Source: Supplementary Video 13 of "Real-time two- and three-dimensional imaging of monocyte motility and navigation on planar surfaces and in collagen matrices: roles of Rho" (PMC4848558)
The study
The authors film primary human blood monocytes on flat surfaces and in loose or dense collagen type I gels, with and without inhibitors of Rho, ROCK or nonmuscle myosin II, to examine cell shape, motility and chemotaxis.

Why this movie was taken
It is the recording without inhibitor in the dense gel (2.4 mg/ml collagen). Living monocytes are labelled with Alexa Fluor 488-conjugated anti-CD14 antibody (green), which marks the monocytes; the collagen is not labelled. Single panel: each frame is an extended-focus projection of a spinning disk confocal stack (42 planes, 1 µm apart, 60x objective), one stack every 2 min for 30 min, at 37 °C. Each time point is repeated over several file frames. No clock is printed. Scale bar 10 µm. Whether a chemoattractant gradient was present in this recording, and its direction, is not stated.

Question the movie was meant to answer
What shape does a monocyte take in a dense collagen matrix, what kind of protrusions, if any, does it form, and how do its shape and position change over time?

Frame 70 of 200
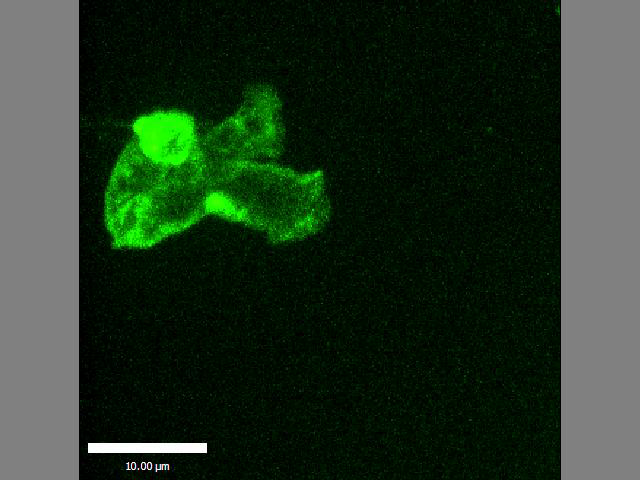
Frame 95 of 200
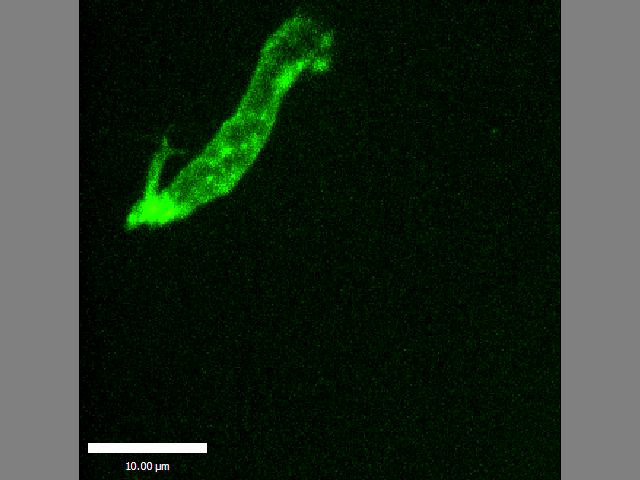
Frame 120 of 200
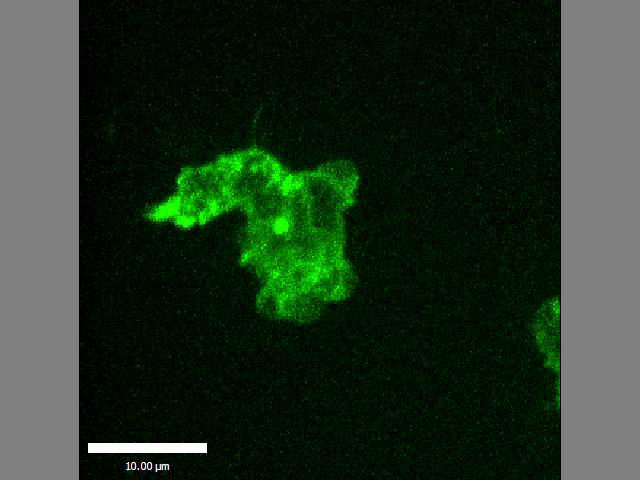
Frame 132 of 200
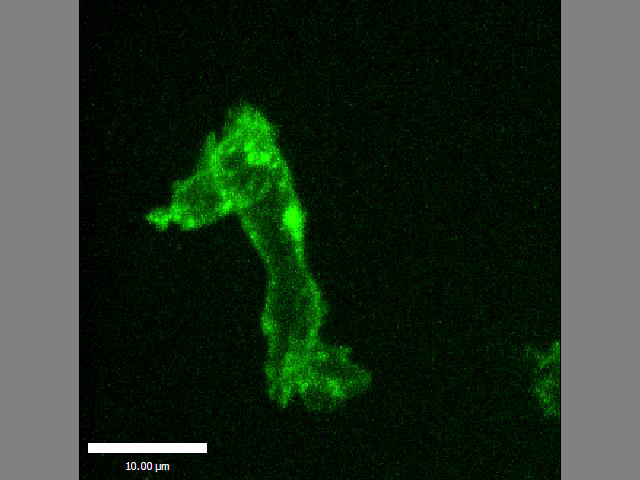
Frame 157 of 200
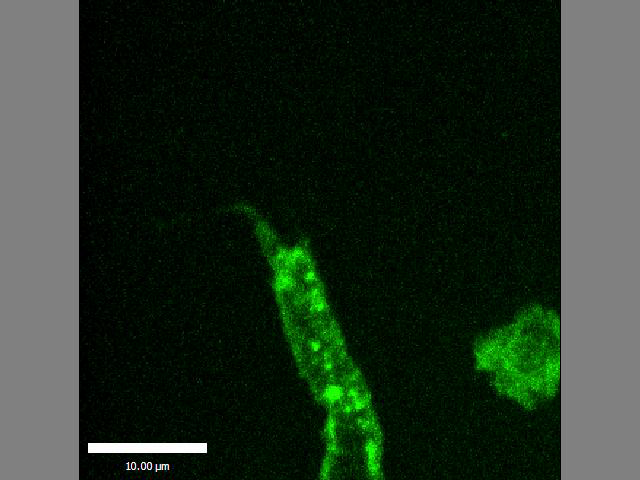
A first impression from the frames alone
A body stalled behind a neck, and a new front starting on its flank. Seen: the tube at frame 95 is 3-4 µm wide along its length. At frame 109 the middle has swollen to about 8 µm around a dim core, just behind a narrow neck, and a small ragged protrusion already lies on the flank of that swelling. By frame 120 the front beyond the neck has been withdrawn and the flank protrusion has become the main front. Inference: the dim core could be the nucleus jammed at a tight pore. Its compression could then help redirect the cell, as nuclear deformation is known to raise actomyosin contractility in other cells. The new front starts beside the blockage rather than at the old tip, which suits this idea. The order is consistent but causality is not shown. Dim cytoplasm or a pressure swelling without a nucleus would look the same.

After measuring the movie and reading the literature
A monocyte drops one arm, advances from its side
One white blood cell in dense collagen swells behind its leading arm, pulls that arm back and moves on from its side, seen once; nothing in the film shows whether a trapped nucleus causes this, and the cell had already tried an arm on that side four to six minutes earlier.

What is missing comes first: nucleus, collagen and depth at frame 109 are not recorded, so the cause of this turn cannot be tested. The event is one cell, once, in three snapshots 2 minutes apart, because the repeated file frames are identical.

The shape sequence is real. At 95 the monocyte is a tube about 3.6-5.2 um wide. At 109 its body has swollen round a dim disc about 7 um across, with a ragged protrusion on its flank. At 120 the upper arm is gone and the side has become the front.

The features suggesting a jam are mixed. The disc is no dimmer relative to its rim than many lobes of this cell, and a point in the neck is equally dim; a surface label leaves any thick lobe dim inside. Yet it is the largest such disc in 12 images, 7.4 um against 6.5 and 6.4 um in front lobes, which speaks for the reader. The neck is 3.9 um wide, the same as the arm beyond it and wider than that stretch of tube 2 minutes before (3.2-3.3 um); only at the strictest threshold does it narrow to 2.5 um.

History favours something more ordinary. Four to six minutes earlier the front was forked, with one arm on the side later taken, and the authors' 3D view confirms both arms. The growth from 95 to 109 lies 97% on ground the cell had already used, against 65% for nearby pixels. But re-use beats that baseline in only 2 of 10 steps, and the growth that makes the new front falls below it (27% against 58%). The side arm had also gone completely by 95, so this is a fresh extension.

I favour exploration by competing arms with withdrawal of the loser (about 50%, inferred). Two other forks in this cell lose an arm without such a swelling, and similar behaviour is known in dendritic and neutrophil-like cells. A held nucleus (about 20%) stays open: a bright body ahead of the step would fit the organelle order reported in dense gels, if it is an organelle cluster. Contraction-driven swelling and tilt in depth, suggested by the dip in area and signal at 95, take about 15% each.

The paper shows the fork in Figure 8A but skips frames 95-120 and does not discuss the switch. Its last panel says 720 s where frame counting gives 960 s. Loose-gel cells in Figure 6 have sheet-like fronts without neck or tube. A nuclear dye with imaged collagen would decide the matter.

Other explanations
1. Nucleus held at a pore redirects the cell, about 20%. For: the dim disc at 113 is the largest found (7.4 um against at most 6.5 um) and lies behind a step in width; at the strictest threshold the neck narrows to 2.5 um. A bright compact body lies ahead of the step at 101 and 113 (205,79; 203,82), and one at 126 lies about 12 um away (201,225); if it is organelles near the nucleus, the order fits dense-gel dendritic cells. Against: no nuclear label; equal dimness in many lobes and at the neck; at 3 of 4 thresholds the neck is no narrower than the arm ahead by more than 0.2 um; the tube was thinner 2 min earlier; 1 event. In HL60 cells nuclear position did not predict the chosen arm until late. The identity of the bright body between images is assumed, and there are other bright peaks at 126.

2. Contraction-driven swelling without nuclear trigger, about 15%. For: the authors presume hydrostatic pressure drives the lobes. Against: volume and pressure not measured.

3. Mainly tilt in depth between 95 and 109, about 15%. For: area and summed signal both dip and rebound (2752 -> 1544 -> 2313 thousand counts); part of the cell ran in depth at frame 82. Against: the sideways move of the front by 120 is too large to be tilt.

4. Chemoattractant change: untestable; no gradient stated for this recording.

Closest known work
Nearest: PMC7265309 (passages read), Kopf 2020. Dendritic cells put several arms into different paths and withdraw the losers; cell shape change also shown in collagen. Same: multiple arms, one withdrawn. Differs: labelled microtubules, engineered junctions, another cell type. Left as new here: only one unlabelled example in a primary human monocyte in dense collagen.

PMC10150694 (passages read), HL60 cells at bifurcating channels: competing fronts; nuclear position not predictive until late; a retracted edge can be reprogrammed only after complete retraction. Differs: channels, optogenetic stimulation.

PMC12307229 (passages read), leukocytes in dense settings: centrosome and organelles ahead of the nucleus. Differs: labelled nuclei; the passages read do not report a turn caused by a jam.

PMC4848558, source (opened): same movie, fork shown, event not described.

PMC4796365 and PMC6627020 (search openings only): nucleus passing pores. PMC7217284 and PMC8059074 could not be opened.

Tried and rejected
Dim core as a nuclear marker: dimness alone fails; size is suggestive only. Neck as a tight pore: not supported at thresholds 30-60, a local narrowing only at 80. Re-use of earlier ground as a general rule: rejected, above baseline in only 2 of 10 steps. Finer timing: impossible, repeats identical. S14 as a test of the swelling: it shows the earlier image only. Horizontal widths in a check were dropped because a fixed window clipped the cell. Not run because impossible here: nuclear position, gel pores, depth at 109.

